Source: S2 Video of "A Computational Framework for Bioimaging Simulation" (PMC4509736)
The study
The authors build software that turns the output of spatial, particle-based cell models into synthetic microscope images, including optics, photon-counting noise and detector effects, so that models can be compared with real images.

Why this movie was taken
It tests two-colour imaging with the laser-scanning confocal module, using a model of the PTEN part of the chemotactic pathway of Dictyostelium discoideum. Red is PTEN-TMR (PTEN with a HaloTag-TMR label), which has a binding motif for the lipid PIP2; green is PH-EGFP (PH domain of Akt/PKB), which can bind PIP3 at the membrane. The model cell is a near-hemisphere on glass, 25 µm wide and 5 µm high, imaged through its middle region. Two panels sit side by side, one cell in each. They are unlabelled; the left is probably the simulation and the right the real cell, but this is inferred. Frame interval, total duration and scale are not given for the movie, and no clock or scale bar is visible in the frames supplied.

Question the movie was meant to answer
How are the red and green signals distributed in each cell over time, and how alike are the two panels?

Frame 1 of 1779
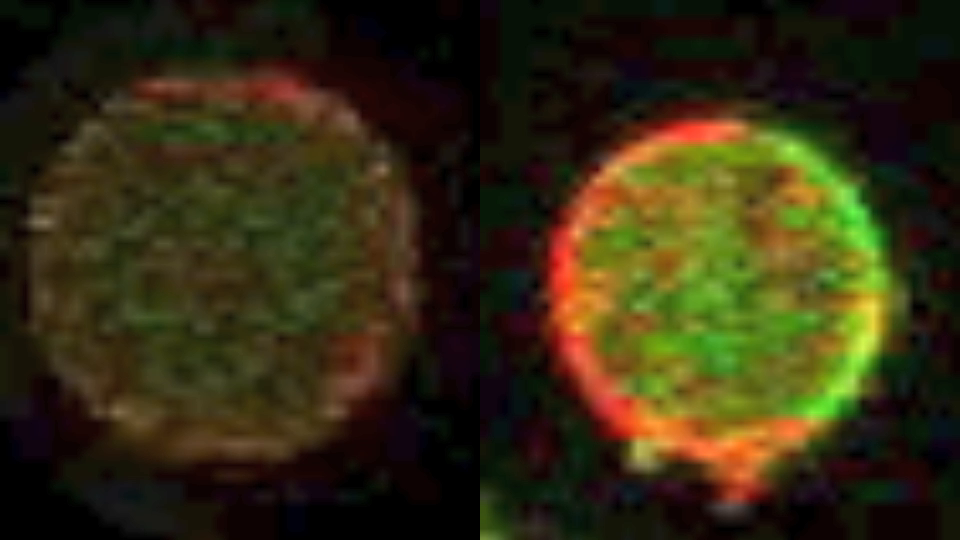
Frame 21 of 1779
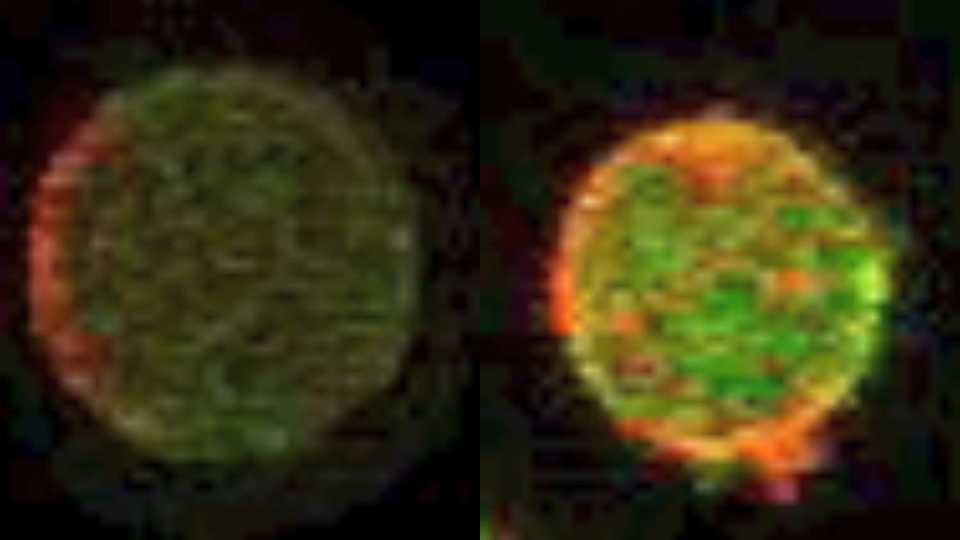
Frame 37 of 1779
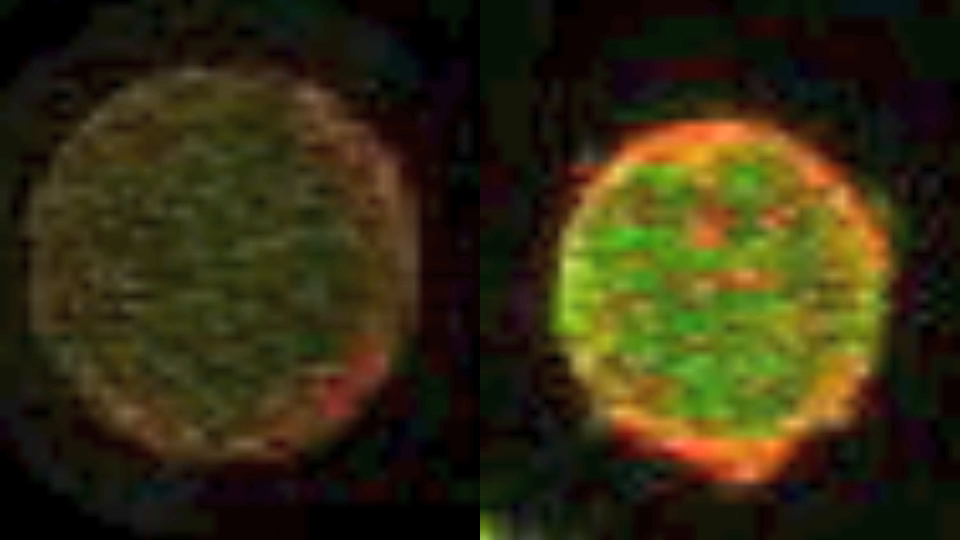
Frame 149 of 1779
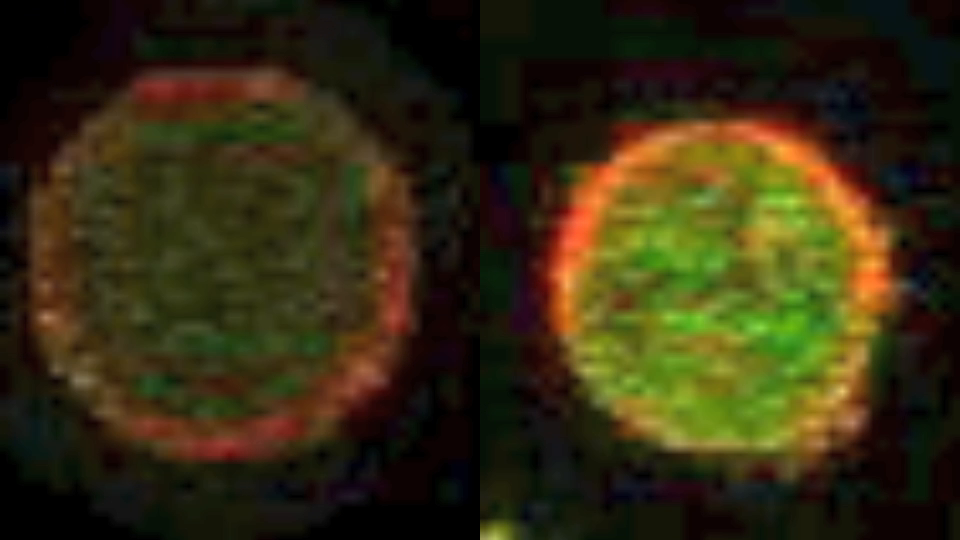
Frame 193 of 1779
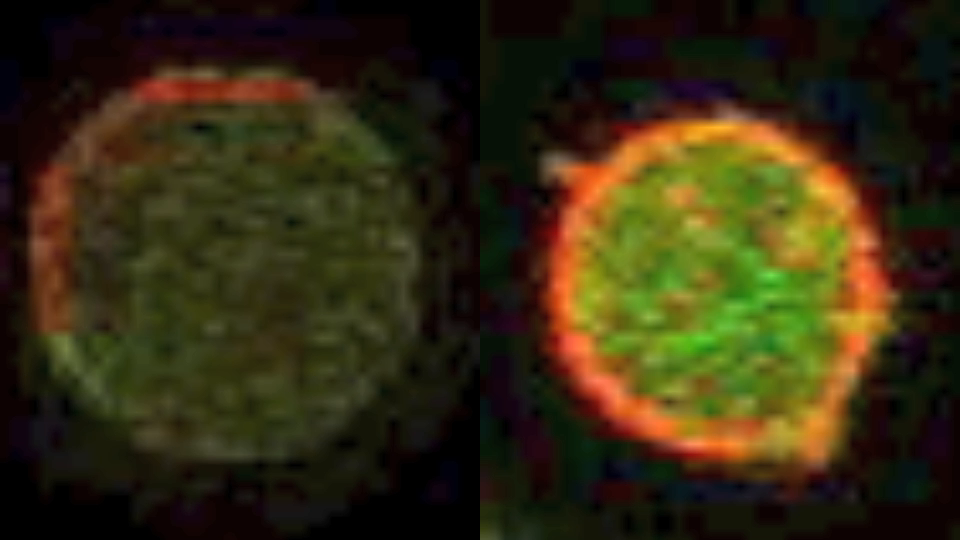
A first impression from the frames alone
A nominally round model cell keeps a fixed pacemaker side for tens of cycles. Seen: PTEN-TMR repeatedly rebuilds on the right or base and is last cleared on the left (21, 356, 559, 762, 863, 1117, 1309, 1472). The background describes a near-hemispherical cell and gives no cue that should favour one side. Established: identical noisy oscillators around a symmetric rim should let the leading site wander. Inference: a lasting phase gradient, the initial condition, the lattice or a hidden asymmetry may hold the origin. If it is numerical, the apparent wave direction is not a prediction of the biochemistry.

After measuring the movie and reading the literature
Simulated cell's waves always start one side
In one run of a simulated amoeba, all 53 cycles of a membrane protein began on the right and ended on the left, although that side drifted by up to 92 degrees; eight whole-cycle slips in the pattern hint at a rotating wave near the imaged plane, but what holds the side is not established.

What is not known comes first. Only one run of this model is published, and the decisive checks, new seeds, a rotated lattice and a uniform start, could not be done: my rebuild from the supplement never reproduced the rhythm, and the supplement's rate units are incomplete.

What is seen is firm. The PTEN ring fills and empties every 32.6 movie frames. In 53 of 53 cycle-long windows the leading direction lies within 60 degrees of the right side, and PH, measured in green, agrees to within 6 degrees. The left trails by about 0.3 of a cycle. Scanning is too fast, and runs the wrong way, to cause this.

'Fixed' is too strong. The origin drifts from about 335 degrees in the first half to about 0 late on, over a range of 92 degrees, somewhat less than a free random walk would cover (P = 0.03).

The rim also shows eight dislocations in red, where one stretch completes a whole cycle more than its neighbour. All eight are overlapped by one in green. Seven lie at the upper edge of the leading zone with one sign; one lies at the lower edge with the other. Surrogates with imaging noise alone gave none in 40. The natural reading is a spiral core crossing the imaged plane and returning.

Three measurements limit that reading. The two edges are never disturbed together (0% of frames, correlation -0.50), so a standing pair flanking the origin, my first idea, is unlikely near this plane. Between frames 1050 and 1480 neither edge is disturbed, yet the right still leads. And noise in a simple ring of oscillators can also produce slips.

Nor does plain slow memory do well. Rings started from the measured lag and given noise set from the measured jitter kept so steady a lead in only 2 of 20, 0 of 20 and 0 of 20 runs, though that noise may be overestimated. Something may therefore hold the side: a spiral core (about 0.4), or a hidden geometric or lattice bias (0.25), which the first reader suggested. The outline gives no support for bias and the listed parameters contain none, but neither excludes it.

The source paper shows seven untimed stills and mentions only local oscillations. Stable direction and near-equatorial spiral pairs are known in another PIP3 model, and pinned singularities in real cells. What is left as new is the record of one run. Its practical lesson is modest: wave direction in a single simulated run should not be read as a prediction of the biochemistry.

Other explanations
1. Geometry or lattice bias (0.25, raised because passive memory did poorly). For: one run cannot exclude it; 'Half egg' is undefined and its 13 um size conflicts with 5 um height in the text; origin range is narrower than a free walk (P = 0.03). Against: mean outline round, first harmonic <1 px in about 203; origin drifts about 30-50 deg.

2. Passive memory of the starting state (0.2). For: asymmetry present from the first cycles; R2/D at 0.01 um2/s is about 12,000-15,600 s, longer than the movie if one frame is 5 s (8,895 s; interval stated only for the real cell). Against: 2/20, 0/20, 0/20 ring runs held the lead. Caveat: ring noise was set from measured jitter, which includes imaging error, so it may be too strong, and a ring is not the closed membrane. In the 0.01 ring noise alone gave winding 28% of the time, with 3.3 changes per run on average, so slips by themselves do not prove spirals.

3. Two cores flanking the origin near the plane together (0.1). Opposite signs on the two sides, but 7 against 1 episodes and never together.

4. A patch with faster rhythm (0.04). No spatial parameter in S5; away from slips all angles complete 49.7-50.1 cycles, which entrainment would also give.

5. Scan or display artefact (<0.02). Scan about 1.1 s top to bottom; the lag is about 10 movie frames, right to left, in both colours.

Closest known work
NEAREST: PMC11079865 (opened, passages), a numerical study of PIP3 waves on adherent cell shapes. Same: direction stable once set after about 1000 s; spiral pairs, in one mode near the equatorial height. Differs: another model; pinning there is attributed to limited diffusion at the contact line, whereas S5 has one membrane diffusion value. I did not find a simultaneous pair.

PMC8479871 (opened, passages): real actin-inhibited Dictyostelium; PIP3 singularities pinned at, and moving along, the contact perimeter. Same kind of object, seen over the whole membrane.

PMC6990473 (opened, word search only): simulator paper, no PTEN or PIP3 found.
PMC4509736 (source, opened).
Openings only: PMC6432713, PMC3199247. Arai 2010 and Shibata 2012 (cited in S3) were not returned by search and were not read.

LEFT AS NEW: only the per-cycle record of the origin (53/53) and the eight dislocations in this published run.

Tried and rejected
Model rerun: a stochastic S5 on a half-ellipsoid mesh, second-order rates read as m2/s, gave slow patches or extinction and never the 32.6-frame rhythm, in 6 runs of 6000 s (3 factors, 2 seeds) and 8 of 1800 s (rates scaled 2-25), after 3 short runs. It says nothing about seeds or lattice. The well-mixed version fell to zero PIP3 at every area tried; since the spatial version also failed, I no longer use this as support.

Simultaneous spiral pair: my earlier reading, withdrawn to 0.1 after a check.

'Slow diffusion is enough to explain the memory': withdrawn after the ring test (2/20, 0/20, 0/20).

Dislocation at 961-1012 absent in green: corrected; it is there (958-985) but shorter than my earlier 10-sample cut-off.

Rotating wave throughout: rejected, winding zero in 480/593 frames. Strictly fixed origin: rejected.

Real cell: irregular patches at scattered angles, spectral peaks differing by colour (396 and 236 frames); no matching pacemaker.

